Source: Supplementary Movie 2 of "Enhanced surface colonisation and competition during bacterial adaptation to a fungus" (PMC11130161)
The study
The authors grew the bacterium Bacillus subtilis together with the fungus Aspergillus niger on agar for 10 weekly transfers. Only the bacterium was carried over; fresh spores from the same fungal stock were used each time. They then compared evolved bacterial isolates with the ancestor, alone and next to the fungus.

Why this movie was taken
It shows one co-culture-evolved isolate, CoEvo2, growing with the fungus; a companion movie shows the ancestor in the same layout. A. niger strain N402 was streaked above and below the centre one day before the bacterium was spotted in the middle. The medium is LB agar in a 45 mm Petri dish. It is a single greyscale time-lapse view of the plate from the first growth of the bacterial spot onwards; no fluorescent marker is described. The file has 240 frames. Frame interval, total duration and temperature for this movie are not stated, and no clock or scale bar is visible in the first and last frames.

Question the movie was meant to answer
How do the bacterial spot and the two fungal streaks grow over time when they share the plate?

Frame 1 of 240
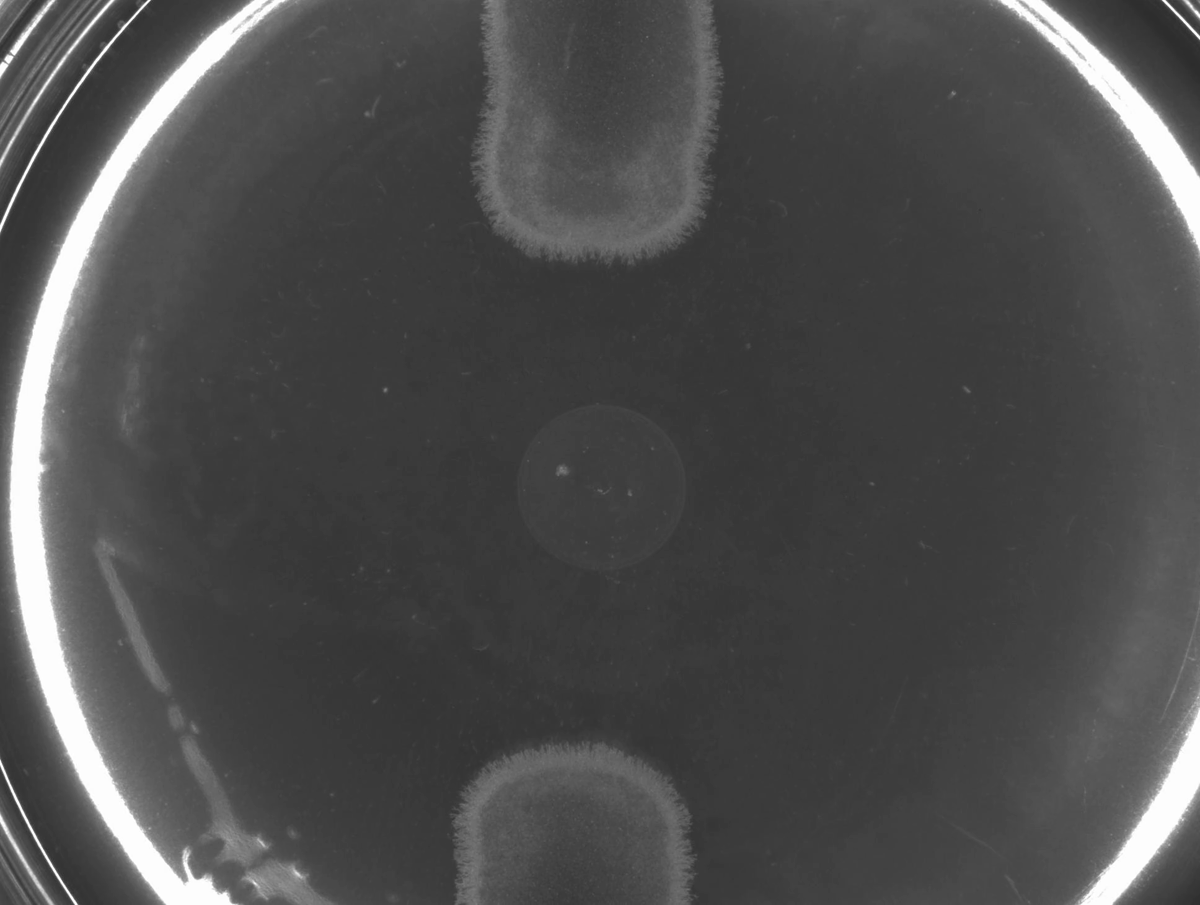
Two organisms that grow in different ways are about to compete for one LB agar surface. Aspergillus niger extends by hyphal tips that elongate and branch outward, and the mycelium behind them feeds the front. Bacillus subtilis multiplies by division, and its colony can spread as cells push outward in a matrix or slide on secreted surfactant. In other work, A. niger acidifies its medium with organic acids, while B. subtilis releases lipopeptides such as surfactin that can harm hyphae. The movie asks whether CoEvo2, after ten transfers beside the fungus, can claim the space between the streaks or is overgrown. Only a comparison with the ancestor can tie the outcome to evolution.

The fungus has used its one-day head start. Both streaks are already mycelium, with a fringe of fine hyphae around the sides and tips marking the likely growing margin. No dark conidial heads are evident, so the streaks are probably still vegetative. The bacteria have barely begun: the spot is a faint disc with a thin rim, nearly as transparent as bare agar, so it holds little biomass. The agar between them is still open on both sides, by roughly one spot diameter or slightly less toward the upper streak, and neither partner shows a visible response yet.

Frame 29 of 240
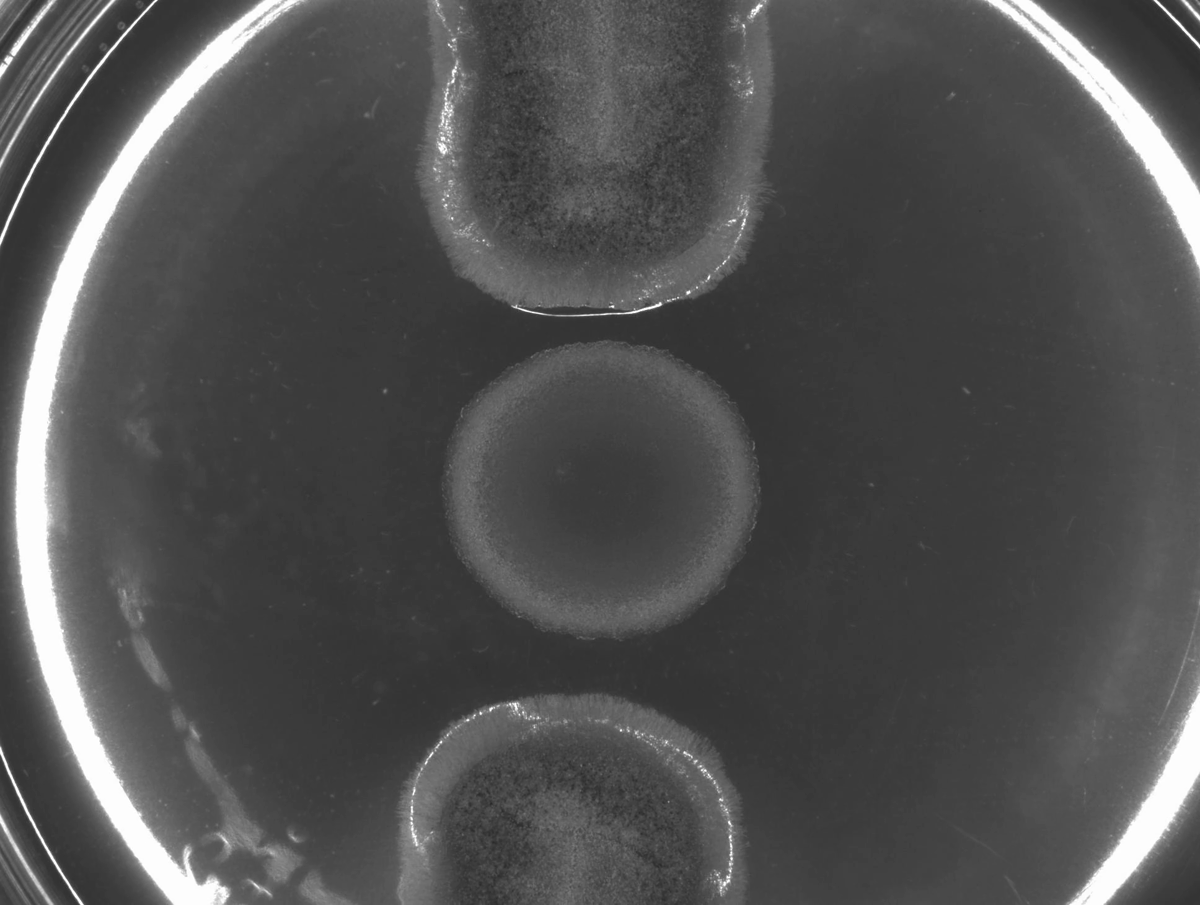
CoEvo2 has moved from filling its inoculated spot to expanding as a colony, and it is now closing on the fungus faster than the fungus is closing on it. The cells first thickened at the rim, where the drying drop probably left most of them, then merged into an even lawn. The edge then accelerated outward, nearly doubling the colony's diameter and leaving a dense outer ring around a darker centre. Growth and matrix or surfactant spreading could each drive this.

Hyphal tips kept extending, but those facing the bacteria gained less late in the interval, and their ragged fringe has smoothed. Diffusing lipopeptides or nutrient depletion could explain this, though no contact has occurred. A shiny liquid film borders both mycelia. Surfactin wetting is possible, but the film began partly on flanks away from the bacteria, so fungal exudate remains plausible.

Behind the fronts, dark speckling suggests aerial heads are starting to make black conidia, so the streaks are no longer purely vegetative.

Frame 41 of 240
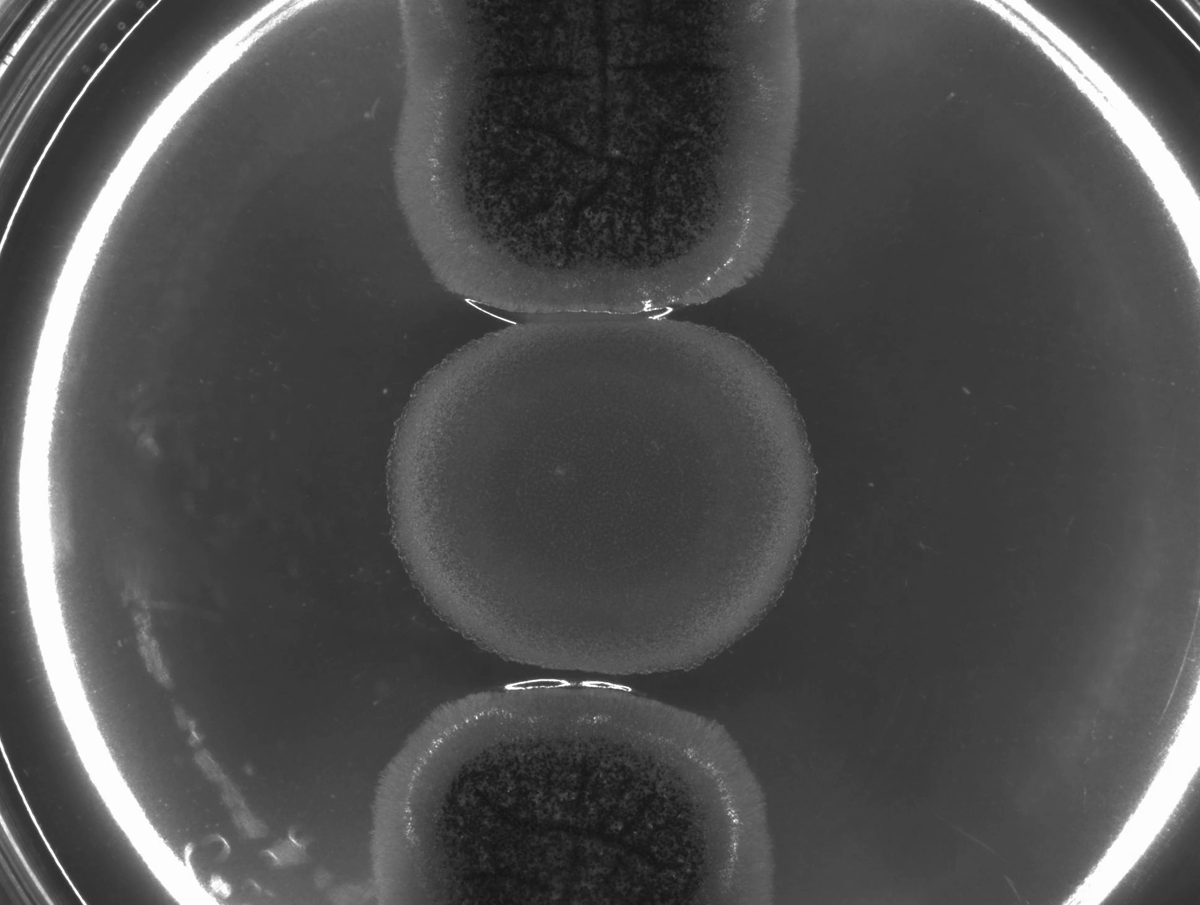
CoEvo2 has met the upper streak through liquid, and its growth now depends on direction. The colony keeps spreading fast into open agar on both sides, but its upper edge flattens and almost stops once it reaches the film under the fungus; the lower edge still advances, more slowly than the sides. The round colony has therefore become broader than tall. Nutrient depletion, fungal acid or the film itself could restrain those edges.

The fungus shows the same asymmetry: its flanks extend while the facing hyphae gain almost nothing. Growth elsewhere argues against general exhaustion and fits a local bacterial inhibitor or local depletion. The upper film merges with the colony edge, leaving a narrow wet gap without clear hyphal contact. A new film appears on the lower streak's bacteria-facing front before contact, which strengthens the case for bacterial surfactant, though fungal exudate is still possible.

Behind the margins, darkening fills the streak centres, probably as conidia mature and melanise, so sporulation continues despite the stalled front.

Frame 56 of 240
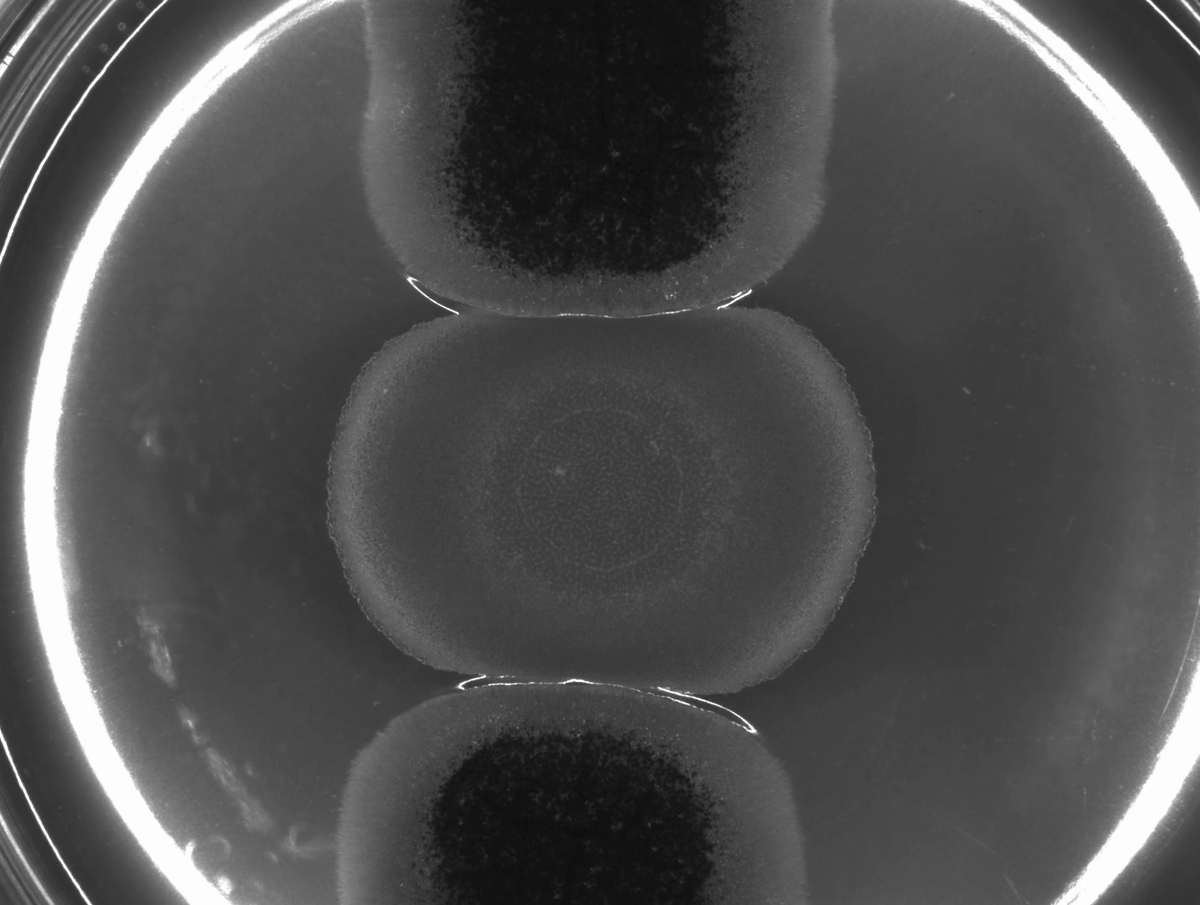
CoEvo2 has now met the lower streak too, and both facing fronts have come to a standstill. Soon after the interval began, its lower edge reached the film, then flattened and nearly stopped, as the upper edge had. The free sides kept advancing at a fairly steady pace, faster than the fungal flanks, so the colony still has growth capacity and the restraint is local. The film lengthens along each contact line as the colony broadens, consistent with bacterial surfactant wetting the boundary, though fungal exudate may contribute. Neither partner visibly overgrows the other.

Behind its front, the colony is differentiating: a grainy texture and concentric rings emerge, the innermost roughly matching the original spot. The rings stay round although the colony is now oblong, so they probably reflect cell age and early matrix-rich biofilm rather than a response to the fungus.

The streak centres blacken further and their dark zones spread slightly, consistent with continued conidiation away from the stalled margins.

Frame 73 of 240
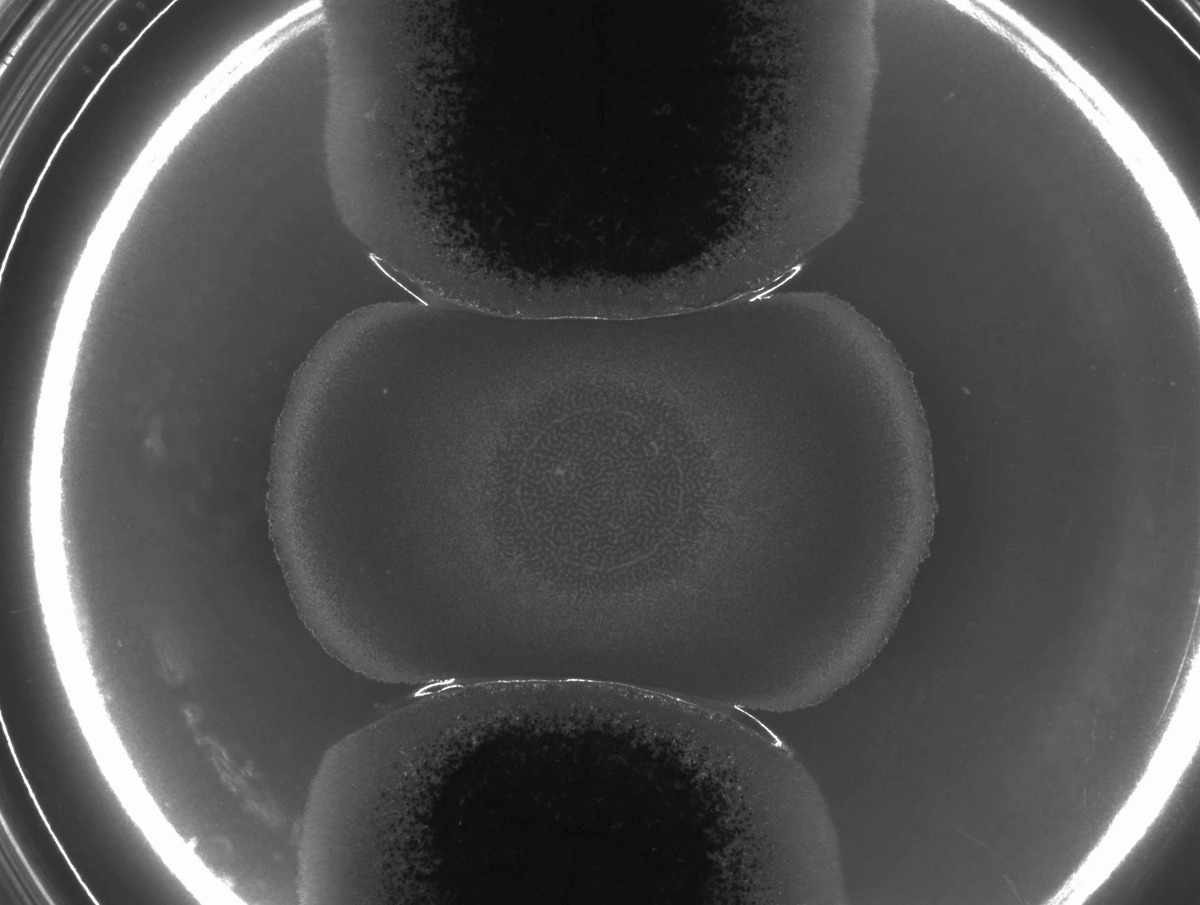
CoEvo2 now gains ground by flanking the fungus rather than displacing it. The bacteria keep spreading at a nearly steady pace into free agar, faster than the fungal flanks, while both contact fronts barely move. The colony's corners have pushed past the tips of the streaks and begun to curve around them, giving it a waisted shape. Beside these corners, the fungal margin is cut obliquely while hyphae farther away keep extending. That gradient fits an inhibitor diffusing from the bacteria, or nutrient depletion around them, and the film's ends move outward with the contact line.

Along the stalled fronts, dark speckles now lie close to the margin, revising my earlier view that conidiation stayed well behind it. Hyphae that stop extending probably mature and sporulate in place, though stress could contribute.

In the colony's oldest part, grains have joined into a maze of short ridges, probably early matrix-supported wrinkling. The pale halo around them now stretches sideways, so this later zone follows the colony's restricted growth.

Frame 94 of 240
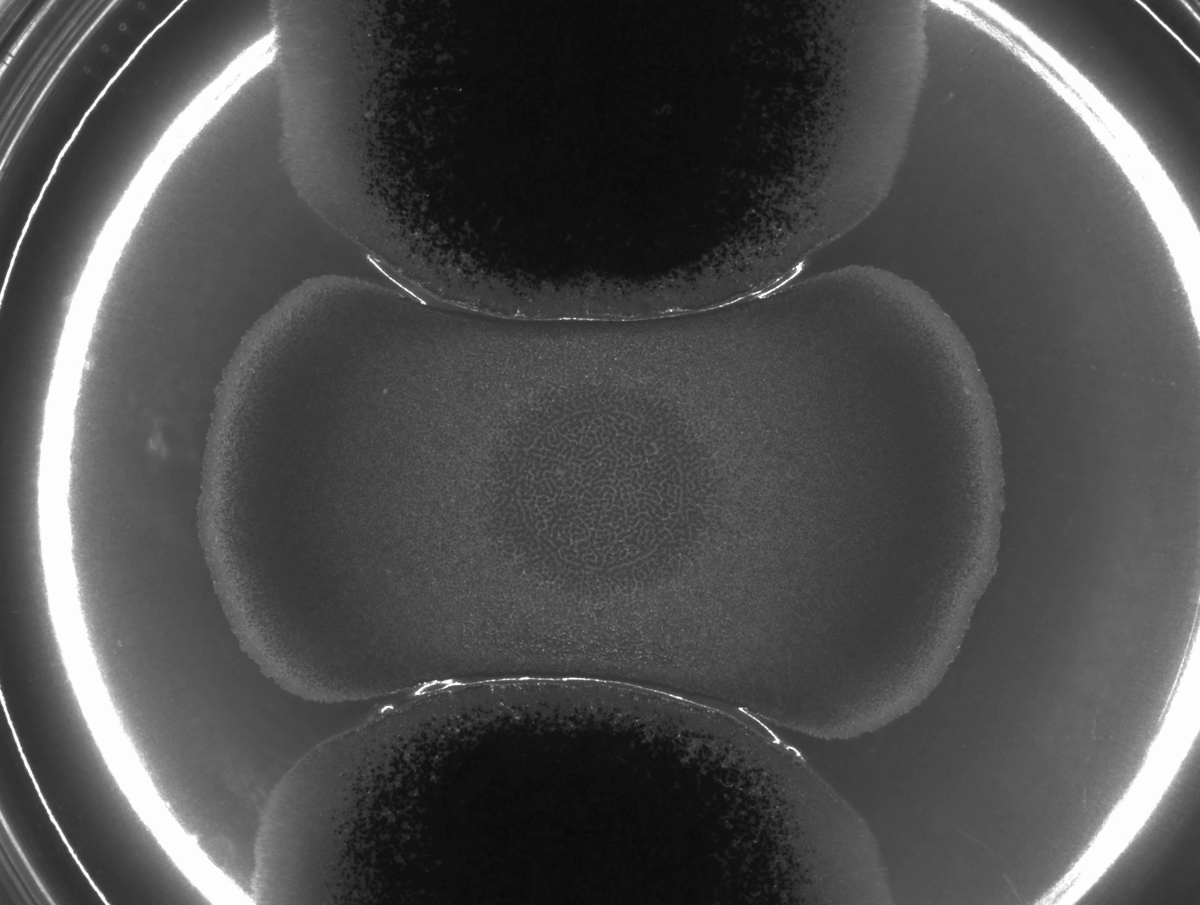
CoEvo2 keeps enclosing the streak tips while the stalemate at both contact fronts holds. Its free sides still advance steadily, roughly one and a half times as fast as the fungal flanks, and its corner lobes push farther past the tips, but more slowly than the sides. Open agar still separates most of each lobe from the fungus, yet the oblique, restrained stretch of mycelium has lengthened. Restraint without contact favours a diffusible inhibitor, possibly lipopeptides, or local nutrient depletion. The upper film's ends have stayed put, so my earlier view that they follow the growing colony fits only the lower streak, where small new patches appear.

Inside the colony, the central ridges have joined into a sharper network without that disc widening, while a pale grainy zone spreads sideways and to both contacts, probably as later-formed lawn thickens and begins making matrix.

Along the fungal flanks, the blackening zone trails the growing margin at a near-constant distance, suggesting conidiation follows hyphal age there.

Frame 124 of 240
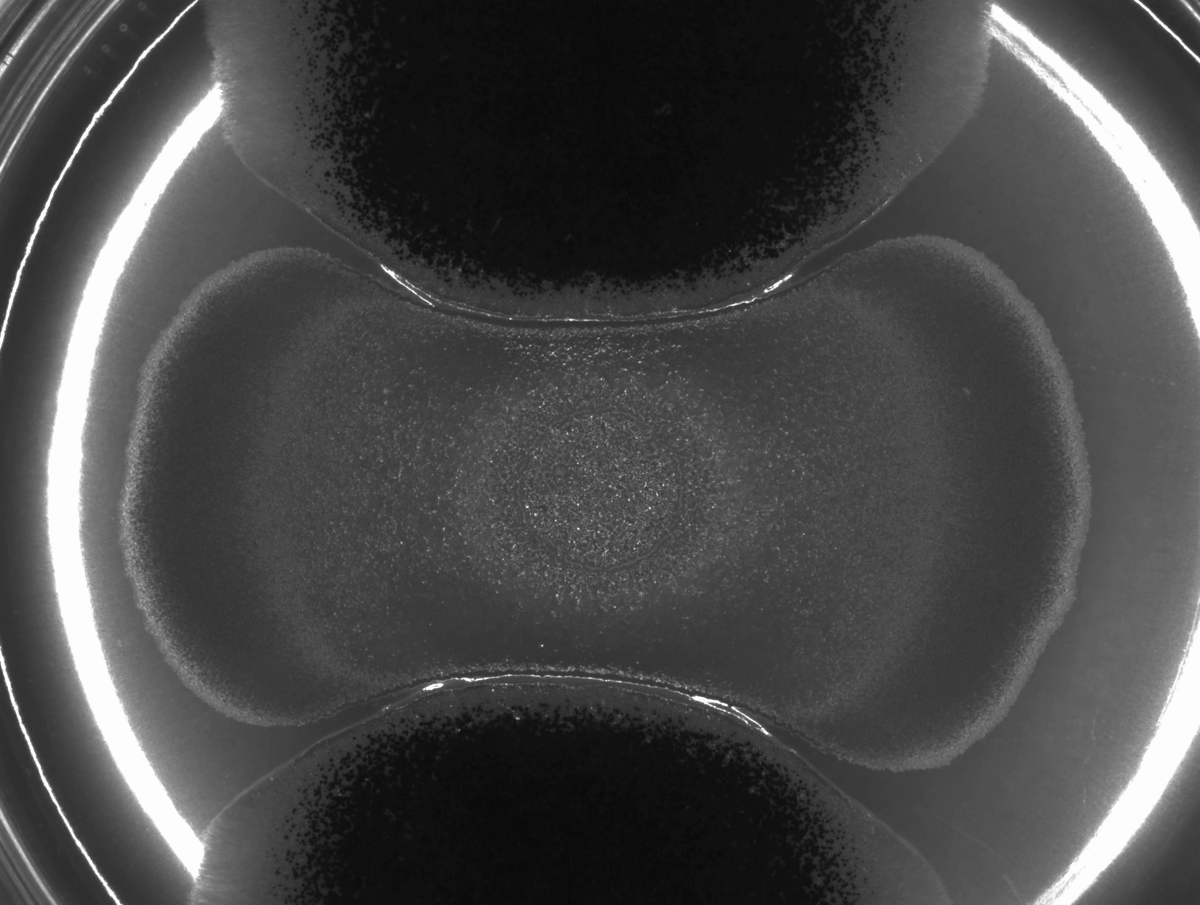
CoEvo2 continues to outflank the streaks while neither contact front gives way. Its free sides keep nearly their earlier pace, slowing slightly late on. Their lead over the fungal flanks looks slightly smaller than before, so the fungus is inhibited locally but still vigorous elsewhere. The lobes lengthen past the streak tips, yet an open wedge persists between them and the mycelium. The oblique margin facing each wedge has lengthened and smoothed, so more hyphae are restrained without contact, again fitting a diffusible inhibitor or local depletion.

The main change is inside the colony. Bright grains appear first toward the contact sides, then across the centre, and the ridge network fades into granular texture. The central wrinkling I called early has therefore not deepened into folds; thickening lawn or matrix may be filling the furrows, though ageing is possible. A paler zone follows each free edge, crossing a given place about 55 to 60 frames after the edge did, which suggests maturation at a set age of the lawn. Strips near the contacts turn smoother and darker, clearest along the lower streak, perhaps from local nutrient or chemical differences.

Conidiation still follows the fungal flanks outward.

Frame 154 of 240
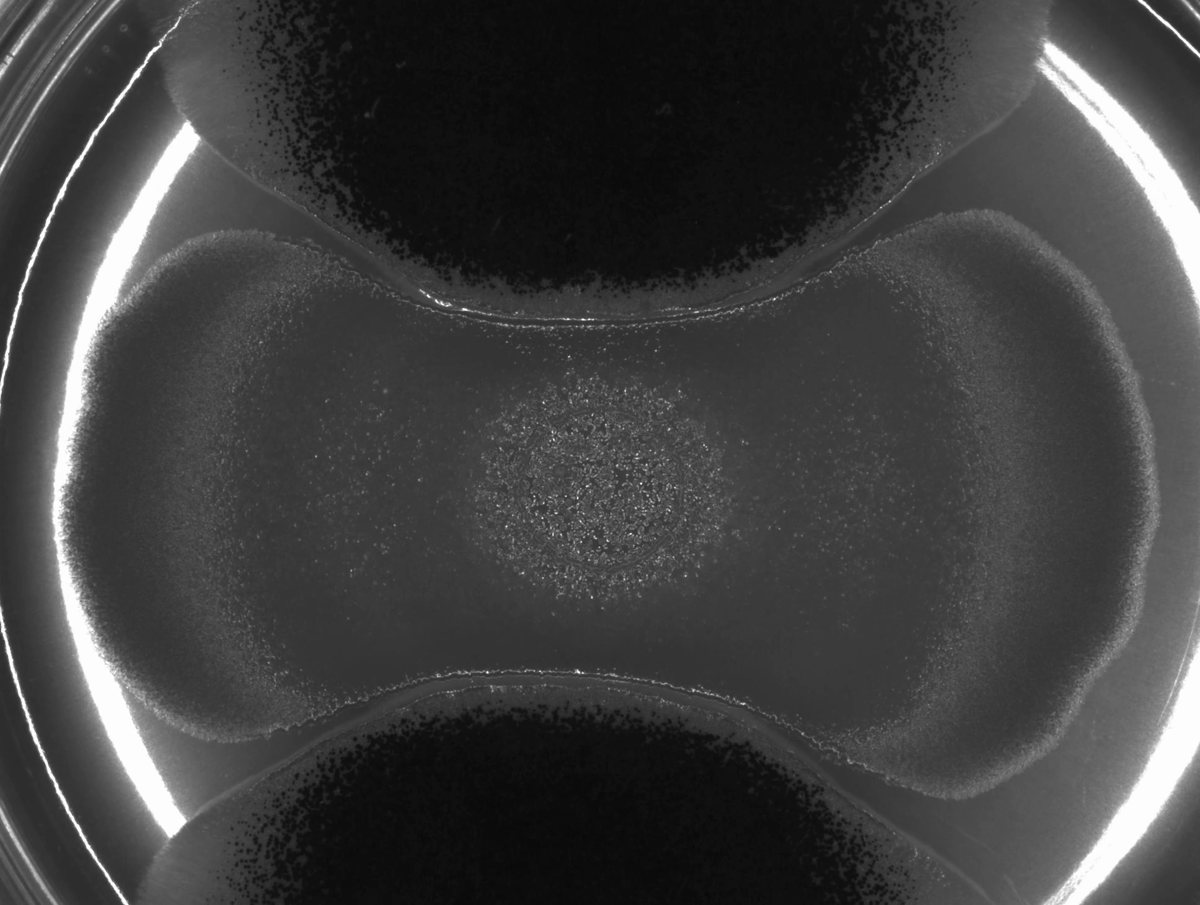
CoEvo2 still has an actively growing edge, but most of the lawn behind it is entering a later state. The free sides advance about a quarter more slowly than in the last interval. The fungal flanks slow as well and still move only about three-quarters as fast, so the bacterial lead narrows little; shrinking nutrients could be slowing both. The corner lobes grow more slowly, and the inner ends of the open wedges narrow as the contact line lengthens. Neither partner crosses it.

The shiny film mostly fades from both boundaries while the stalemate holds. Drying or absorption could remove it, so bulk liquid is probably not needed to keep the fronts stalled; a diffusible inhibitor or depletion remains possible.

Inside, the pale band moves outward behind each free edge, and the grainy lawn behind it fades to smooth and dark. This corrects my view of the dark contact strips as purely local: the change is colony-wide. It did begin earlier beside the lower streak, where lawn smoothed roughly 35 to 40 frames sooner than lawn of the same age on the free sides. Spore formation, lysis or altered matrix could explain it. The oldest central disc stays coarse and grainy, so its cells or matrix differ.

